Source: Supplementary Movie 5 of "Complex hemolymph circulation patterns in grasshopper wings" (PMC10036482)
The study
The authors inject neutrally buoyant green fluorescent polystyrene particles (3 and 6 µm) into the abdomen of live adult Schistocerca americana, restrain them at rest with wings spread between glass slides, and film and track particles carried by hemolymph in the wings and body.

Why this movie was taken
It samples the lattice, one of five wing regions compared, a network of long veins and cross-veins. Left panel: forewing (wing tip to the left, base to the right; bar 200 µm; 0.62 µm per pixel; 596 frames at 10 fps, about 60 s). Right panel: hindwing, a corrugated fan (base to the left, tip to the right; bar 400 µm; 2.68 µm per pixel; 804 frames at 80 fps, about 10 s). Playback is labelled 30 fps, so the panels run at different speeds relative to real time. No clock is printed. Images are greyscale; bright spots include the particles, some of which can be stuck to tissue. Wing drawings mark the lattice (orange) and filmed area (teal). The far-left inset is labelled frames 376-596; its arrows were added by the authors.

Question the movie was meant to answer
How do particles move through the lattice veins of each wing, and does their movement change over time?

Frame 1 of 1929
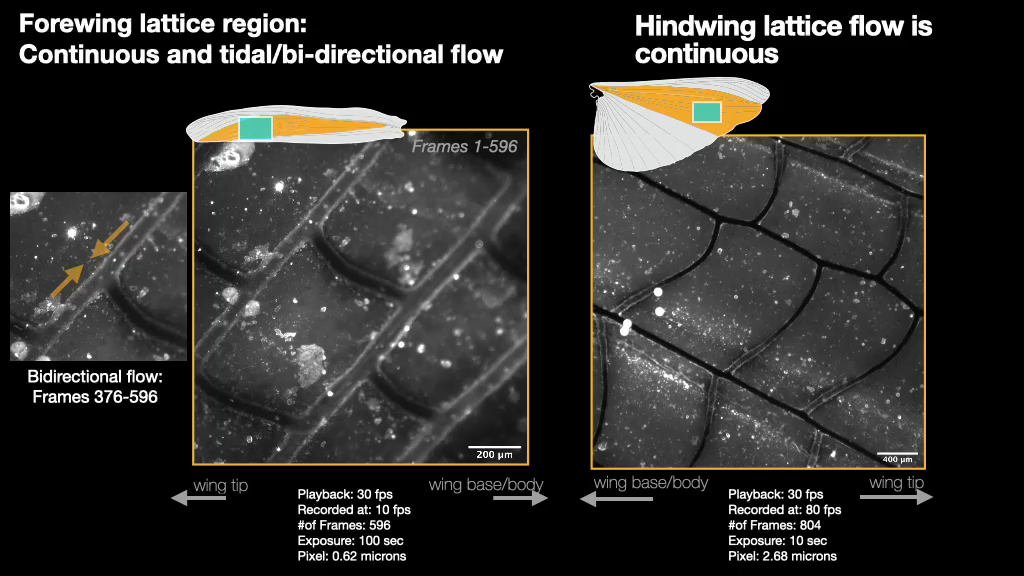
The grasshopper's wing is living tissue. Two thin cuticle sheets enclose tubular veins that carry hemolymph, and many veins also hold tracheae and nerves. In insects generally, the dorsal heart, thoracic wing hearts and abdominal pumping move hemolymph through the wings, often outward along the leading edge and back along the trailing edge. This supplies the wing's living cells and keeps its cuticle hydrated. In the lattice, cross-veins connect neighbouring long veins, giving hemolymph alternative routes. Neutrally buoyant particles should follow it, so their paths will show whether each wing's flow is steady, pulsing or reversing.

In the forewing, parallel long veins, several tens of micrometres wide and edged by brighter walls, enclose membrane cells bounded by darker, curved cross-veins. Many bright spots lie on the membrane, outside the veins, so they are probably surface material or autofluorescent cuticle rather than circulating tracer. Spots along the vein walls could be stuck or carried particles. The hindwing shows a wider-meshed network in which most veins look dark, probably because thick, pigmented cuticle absorbs light, so darkness does not mean a vein is empty.

The animal is at rest, and a single frame cannot show flow. The printed titles and inset arrows state the authors' conclusions; the particles' movement has yet to show them.

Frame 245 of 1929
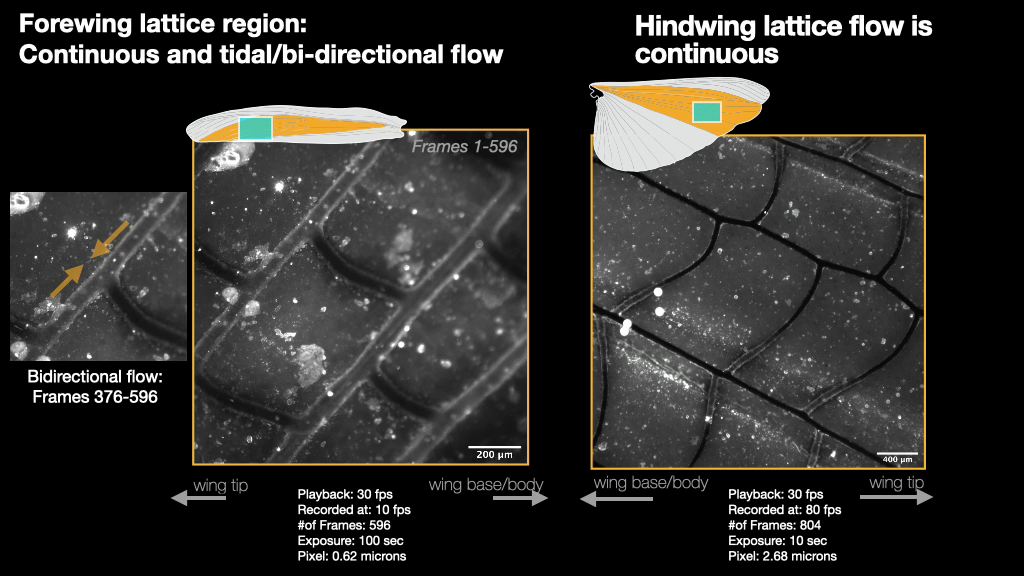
Hemolymph is flowing through the hindwing's cross-veins, carrying tracer from the leading-edge side of the lattice toward the trailing side. In the upper cross-vein, a particle starts near its leading-side end and travels about 0.75 mm along the curved channel. It creeps at roughly 0.15 mm/s, then quickens to more than 0.4 mm/s before easing again. Lower down, a second bright particle or small clump appears where a long vein meets another cross-vein and moves about 0.5 mm into that branch. Neither reverses, so the hindwing shows one-way transport so far, and the dark network does carry fluid.

Movement across the long veins fits the cross-veins acting as bypasses, probably driven by a small pressure difference between neighbouring long veins. The upper particle's initial standstill is only a held image, but its creep once the recording runs is real. It could reflect slower fluid at the junction or near the wall, or a pressure pulse; one particle cannot distinguish these. The large bright bodies stay put, so they are not circulating.

The forewing panel is a still image over this stretch, so it says nothing yet about flow there.

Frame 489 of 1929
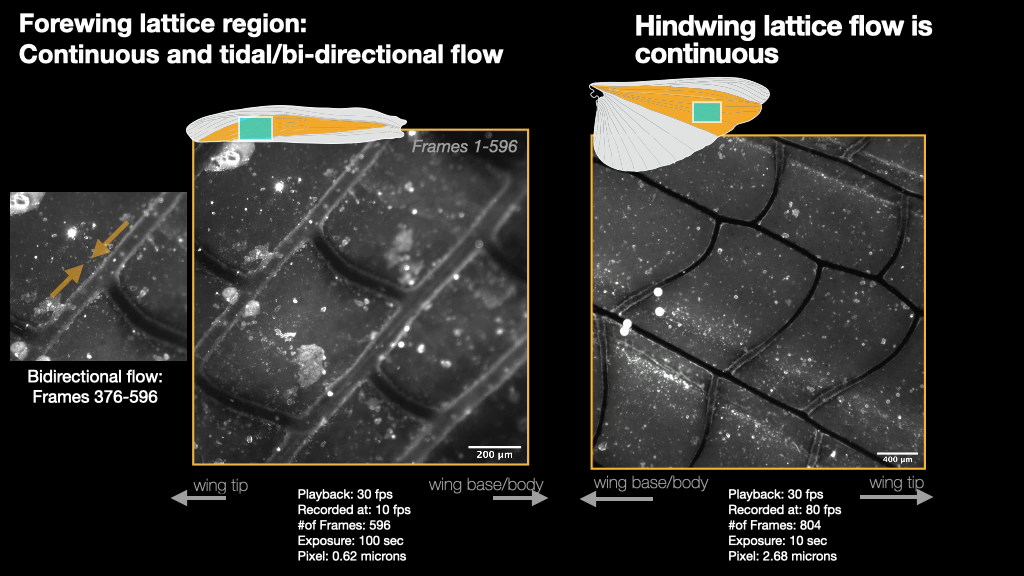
Hemolymph continues through the hindwing's cross-veins in the same direction, with no stop or reversal. The lower particle or clump moves roughly another 0.5 mm along its cross-vein, then passes out of view on the trailing side. The upper particle reaches the end of its cross-vein and turns toward the body along the pigmented long vein, where it shows only as a faint spot for about 0.3 mm. It then brightens as it enters the neighbouring cross-vein on the base side and moves about 0.7 mm along it, away from the leading edge.

The faint link and the steady pace, near 0.35 mm/s in the long vein and 0.4 to 0.5 mm/s beyond it, make this the same particle almost certainly. Hemolymph therefore follows a staggered route: cross-vein, a short stretch of long vein toward the body, then the next cross-vein. That fits return flow spread across the mesh, carrying fluid both trailing-ward and base-ward. The dimming also shows that dark vein cuticle masks tracer without stopping it.

The forewing panel is still a held image, so its proposed reversal cannot be judged yet.

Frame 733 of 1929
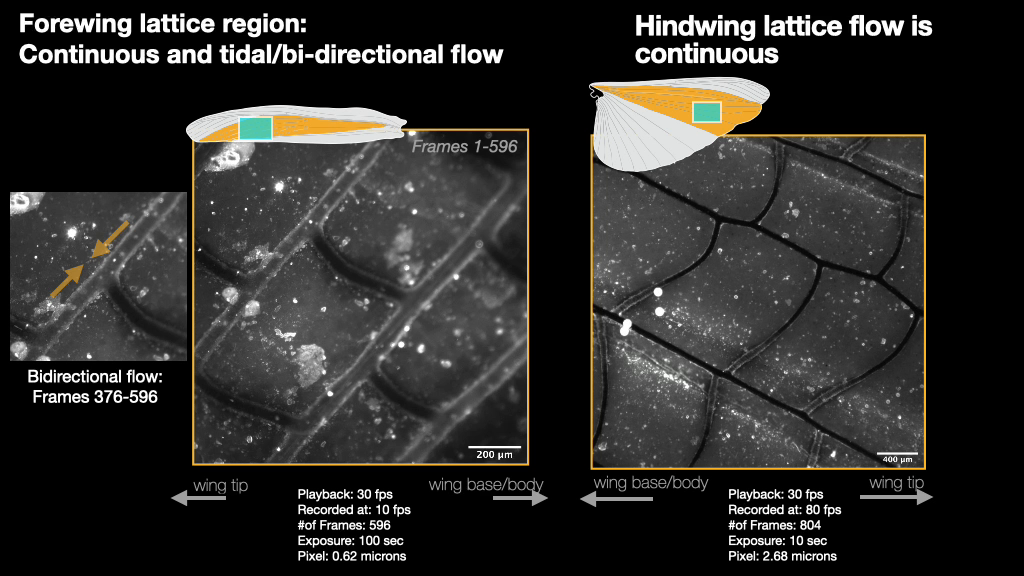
Hemolymph keeps draining through the hindwing's base-side cross-vein in the same direction. The small tracer particle already seen there is carried about another 0.8 mm in 2.2 s, away from the leading edge and toward the body, to where the cross-vein joins the next long vein. It slows modestly along the way, from nearly 0.5 to about 0.35 mm/s, but neither pauses nor turns back, which favours a sustained pressure difference across this branch over a back-and-forth pulse.

The particle then disappears at the junction, probably hidden by the pigmented long vein or by the stationary bright bodies nearby, so its onward route is unknown. Its staggered course fits return flow shared across the mesh. No new moving particle follows, but tracer is sparse, and an absence of particles does not mean hemolymph has stopped.

The forewing panel remains a held image, so its fixed spots are no test of the proposed reversal.

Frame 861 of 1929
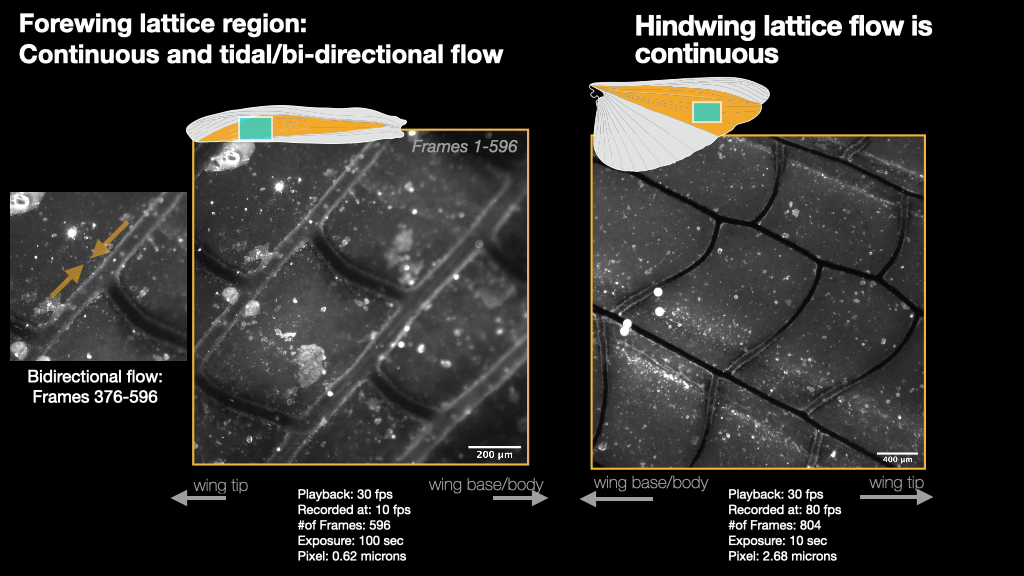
The hindwing lattice carries no visible tracer over this interval, so there is no new evidence about the direction or speed of hemolymph flow. The cross-veins that earlier carried particles toward the trailing side show no successor, and the particle lost at the base-side junction does not visibly re-emerge. The recording is still running, so about 1.6 s of real time passes without a particle.

Hemolymph may still be moving. Few particles reach this part of the wing, pigmented veins can hide them, and stiff cuticle tubes would keep their width while fluid passes through, so an empty view should not be read as a stop. The large bright bodies and membrane spots stay fixed throughout a live recording, which supports reading them as stuck particles, surface material or tissue rather than circulating tracer. One-way hindwing transport therefore still rests on the earlier few particles.

The forewing panel is still a held image, so its fixed spots cannot tell stuck tracer from moving tracer.

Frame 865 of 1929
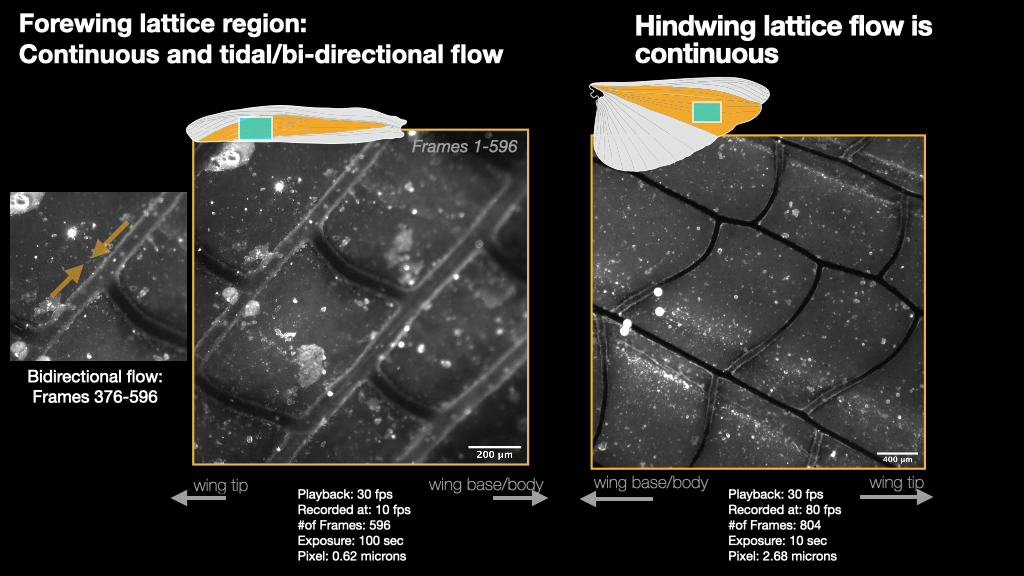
The hindwing shows no new hemolymph transport over these four frames. A small bright spot does appear at the leading-side end of the upper cross-vein, where the first tracked particle began its journey. It could be another tracer particle entering from the adjoining long vein. However, it appears abruptly at exactly the same starting point while the stuck bodies and membrane spots hold their places, so the hindwing recording has almost certainly restarted. The interval since it first began to play also matches its 804 frames. Any passage that follows is then the same hemolymph movement replayed and adds no independent evidence that the flow persists.

The interval is too short to show whether this spot moves. The forewing panel remains a held image, so its flow is still untested. The evidence for one-way hindwing drainage is still the few particles already followed.

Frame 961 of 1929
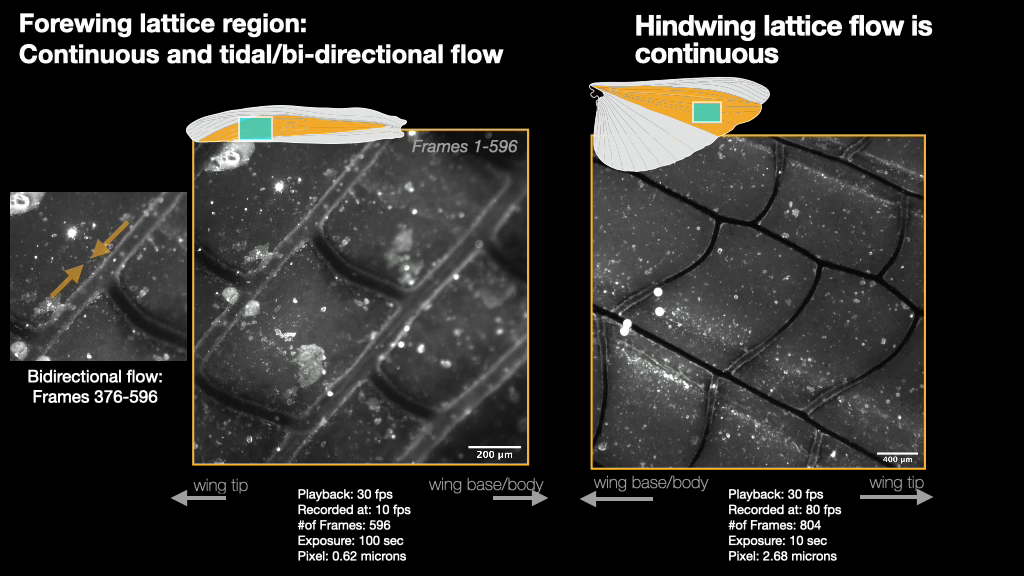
Hemolymph in the forewing is now visibly moving, because its recording begins to play near the end of this interval. In the first long vein, tracer travels from two sides toward one junction. A particle on the base side drifts tipward about 70 µm at roughly 20 µm/s, while others enter from a leading-side cross-vein and head toward the body. The cross-vein between them carries particles trailing-ward into the middle long vein, which moves them baseward. The two opposed streams therefore share one outlet, which suggests pressure is lowest there. In the trailing-most long vein, however, particles leaving a lower cross-vein run tipward, so neighbouring veins need not agree in direction.

The hindwing replays its first pass. The upper particle creeps, then speeds up smoothly, covering about 0.3 mm, with later steps roughly three times its earliest. The lower particle appears and quickens at about the same time, hinting at a shared pulse, although two particles cannot establish it. Hindwing flow can be one-way without being constant in speed.

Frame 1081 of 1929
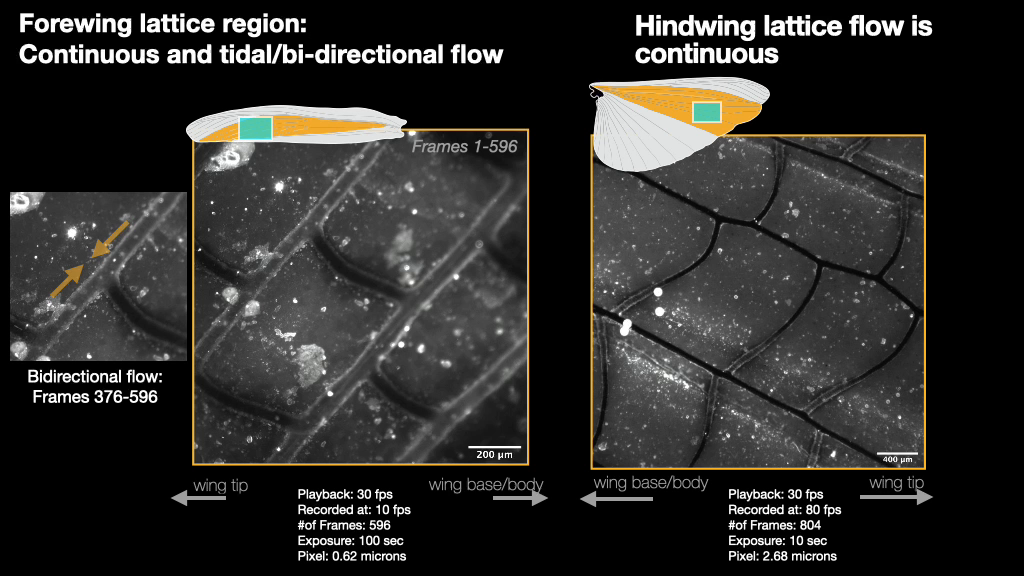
Hemolymph in the forewing keeps converging on a junction and draining through its cross-vein. In the first long vein, tracer from the tip side runs baseward at roughly 150 µm/s, while the base-side particle creeps tipward at about 20 µm/s. Both turn into the same cross-vein, where particles move near 200 µm/s, then go baseward along the middle long vein and into the next trailing-side cross-vein. This is the staggered return route seen in the hindwing. The faster outlet fits two streams merging into one channel.

Farther trailing, a particle crosses from the middle long vein and then heads baseward at about 45 µm/s along the trailing-most vein. Earlier particles leaving that same junction went tipward, so flow in this vein has changed direction within several seconds while the first long vein kept its pattern. Direction is evidently set vein by vein.

In the replayed hindwing, the upper particle covers almost 0.6 mm and slows while the lower one covers about 0.5 mm and gains pace, which weakens the shared pulse suggested earlier.

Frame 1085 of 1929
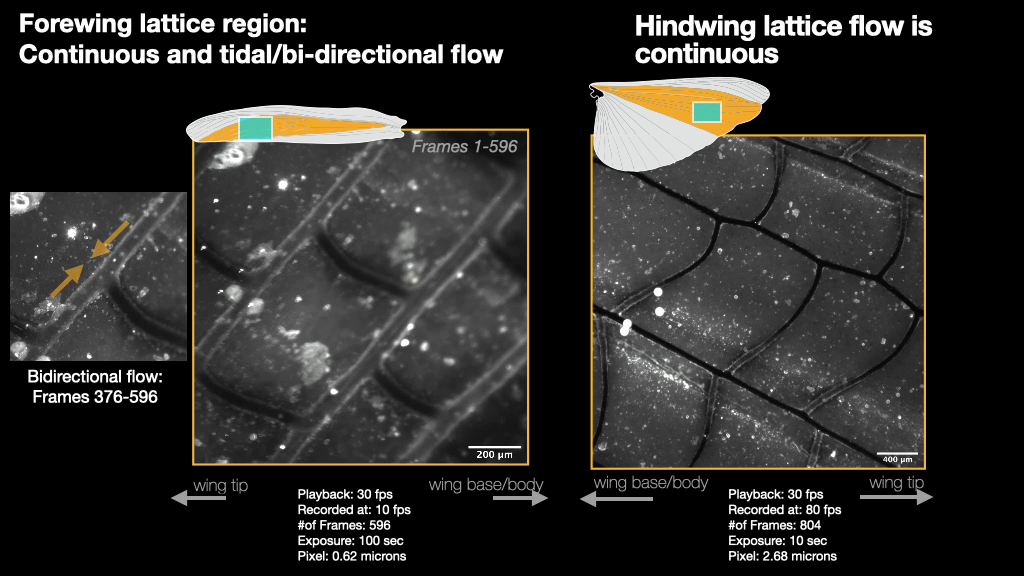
The forewing jolts as a whole while hemolymph keeps flowing inside it. The veins, membrane patches and attached spots all jump roughly 14 µm, mostly toward the base, while fine membrane specks blur. Flow would carry tracer past fixed vein walls, but the attached spots keep their distances from veins and junctions, so the jump is movement or defocus of the wing. Once it is allowed for, particles in the middle and trailing-most long veins have each advanced about 20 µm baseward along their walls.

The jolt falls about 16 s into the forewing's recording, not at its start or end, so a restart does not explain it. A muscle twitch or ventilation movement of the animal, or a disturbance of the mount, could do it. If the animal caused it, pressure in the veins might change briefly, but the tracer shows no reversal here.

The hindwing shows no resolvable change over this short interval.

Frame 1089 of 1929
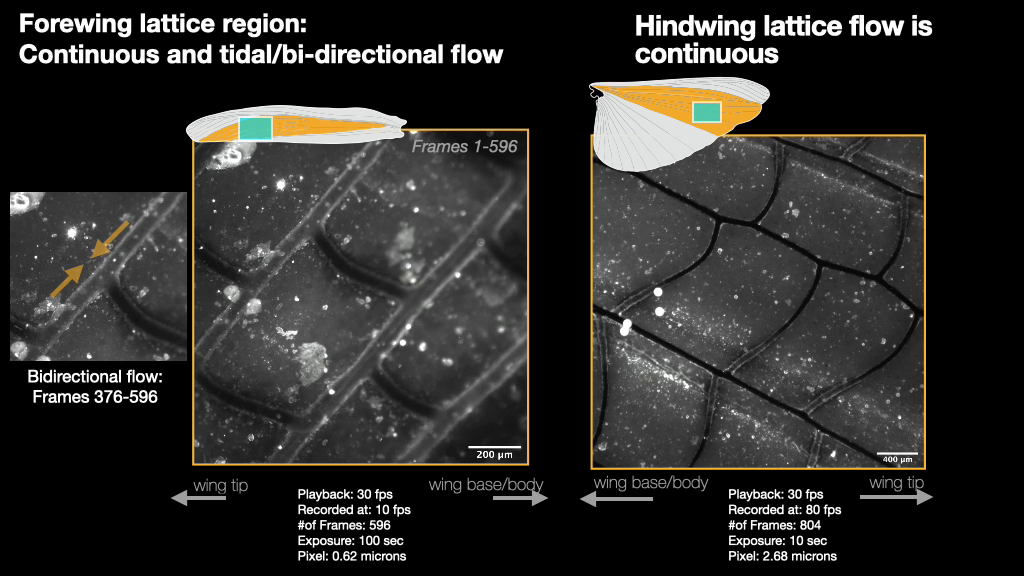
The forewing swings partly back toward the tip by roughly 9 µm, leaving it about 6 µm from where it began, and its membrane specks return to sharp focus. The veins, membrane patches and attached spots move together and keep their spacing, so this is motion of the wing relative to the microscope. Hemolymph carries on regardless: a particle in the middle long vein and another in the trailing-most vein each gain about 15 µm baseward along their walls.

A displacement that rebounds within about half a second fits a brief flexing of the restrained wing, from a muscle twitch, ventilation or disturbance of the mount, though refocusing could contribute. The wing's movement appears too small and brief to redirect flow in these veins. That fits hemolymph being driven by pressure differences across the network rather than by the wing's own motion at rest.

The hindwing shows no resolvable change over this short interval.

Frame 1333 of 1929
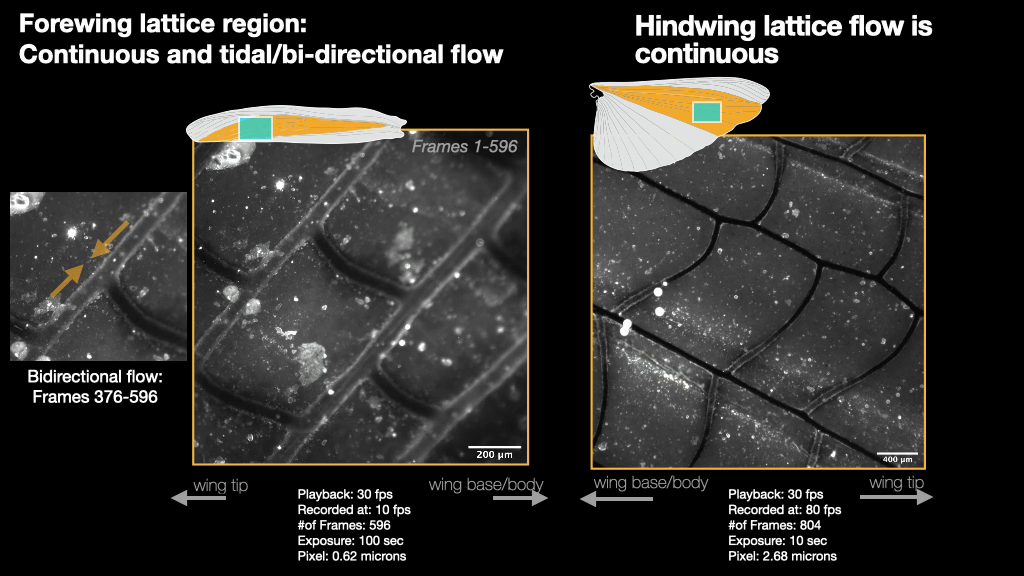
Hemolymph reverses in the forewing's first long vein. At first the old pattern holds: two particles come from the tip side, turn into the cross-vein and reach the middle long vein, where one continues baseward. A base-side particle then moves tipward, slowing, quickening and slowing again. It halts about 30 µm short of the junction and turns back toward the body near the end of the interval. Meanwhile another particle arrives from the tip side at roughly 100 µm/s and closes on the junction instead of meeting an opposing stream. The long vein's two sides now share one direction, so the turn reflects a changed pressure difference along the vein rather than one particle drifting sideways.

In the middle vein, the other particle nearly stalls beside the cross-vein's mouth for several seconds before moving baseward, perhaps held in slow fluid at the wall. The wing itself has settled, and its jolt came about 23 s before the turn, so it is an unlikely trigger.

The replayed hindwing again carries its particle across to the base-side cross-vein, without reversal.

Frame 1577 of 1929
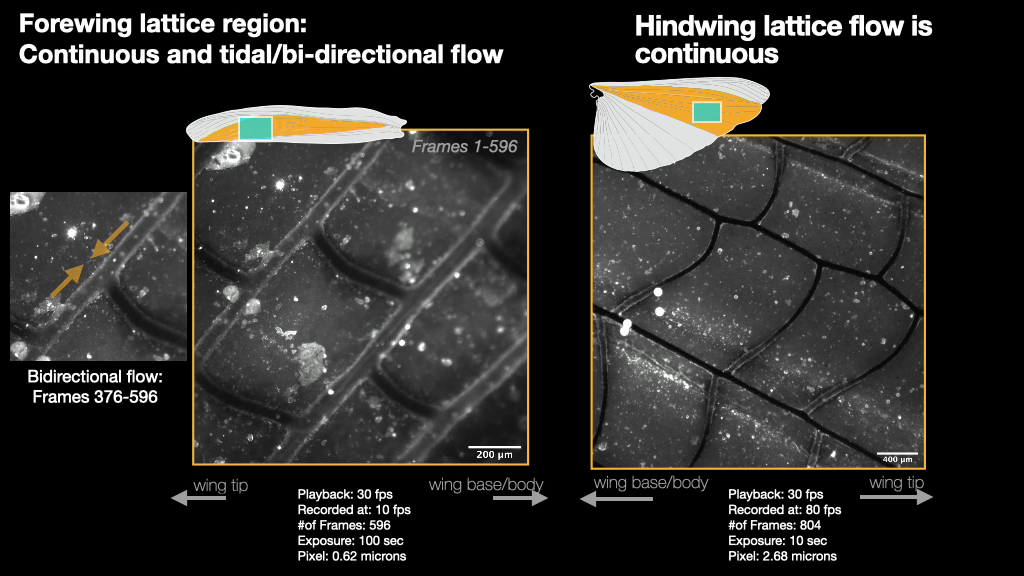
Hemolymph in the forewing's first long vein now moves to and fro. Two particles run baseward past the cross-vein junction, bypassing their former outlet, and stop about 0.34 mm beyond it. They turn tipward for roughly 0.1 mm, hold, then move baseward again before the recording ends and its last image is held. Successive turns are about 7 to 9 s apart. The heart of this species has been recorded compressing about once a second (PMC2672055), so single beats are too fast to explain the tide. A slower change in pumping, breathing or air-filled tracheae is likelier, but none is recorded here.

The middle long vein does not follow. Its particle keeps moving baseward and enters the next trailing-side cross-vein, so neighbouring veins carry a tide and a one-way drain together.

In the replayed hindwing, a particle covers about 0.6 mm to the next long vein at roughly 0.35 mm/s and does not turn back. In such narrow tubes viscosity stops fluid almost as soon as pressure vanishes, so this travel implies a maintained pressure difference.

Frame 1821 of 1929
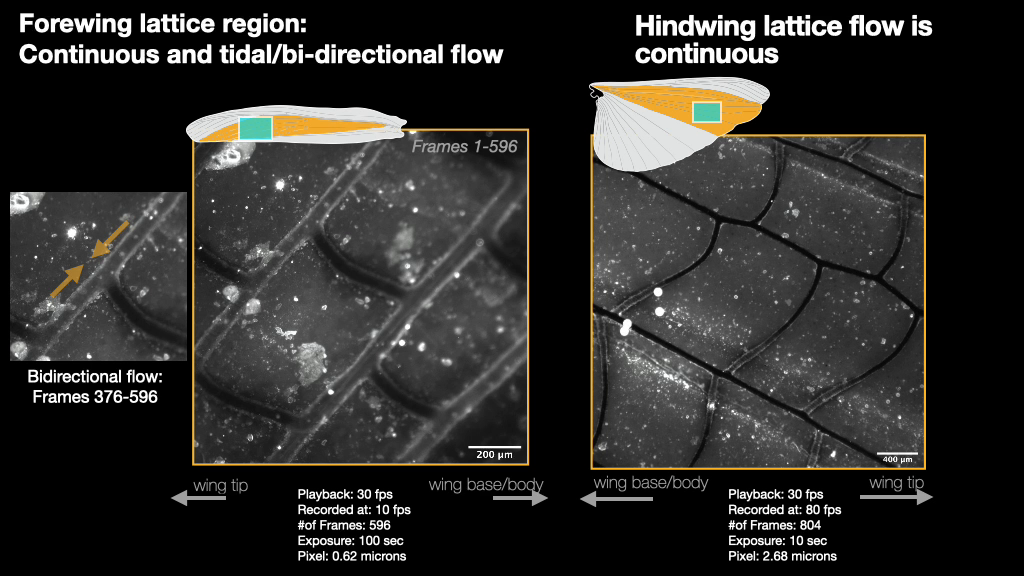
The forewing's tidal episode is shown again in the authors' inset, while the main forewing panel holds its last image. In the first long vein, one particle turns baseward near the junction, a second catches up from the tip side, both pause, drift tipward and begin to move baseward once more. The timing and spacing match the main recording, so this is the same reversal replayed and not a second cycle. The two particles shift together, which supports reversal of the hemolymph itself.

The hindwing begins a third showing, its particles reappearing at their original starting points 804 movie frames after the previous restart. That confirms frame-for-frame timing. The upper particle covers about 0.6 mm in 1.9 s, slow at first and fastest, near 0.45 mm/s, midway. The lower particle or clump advances at about 0.25 to 0.3 mm/s once under way, and neither turns back.

Such flow crosses a cross-vein in a few seconds, whereas diffusion would probably take many minutes, so it could supply the wing's living cells far faster.

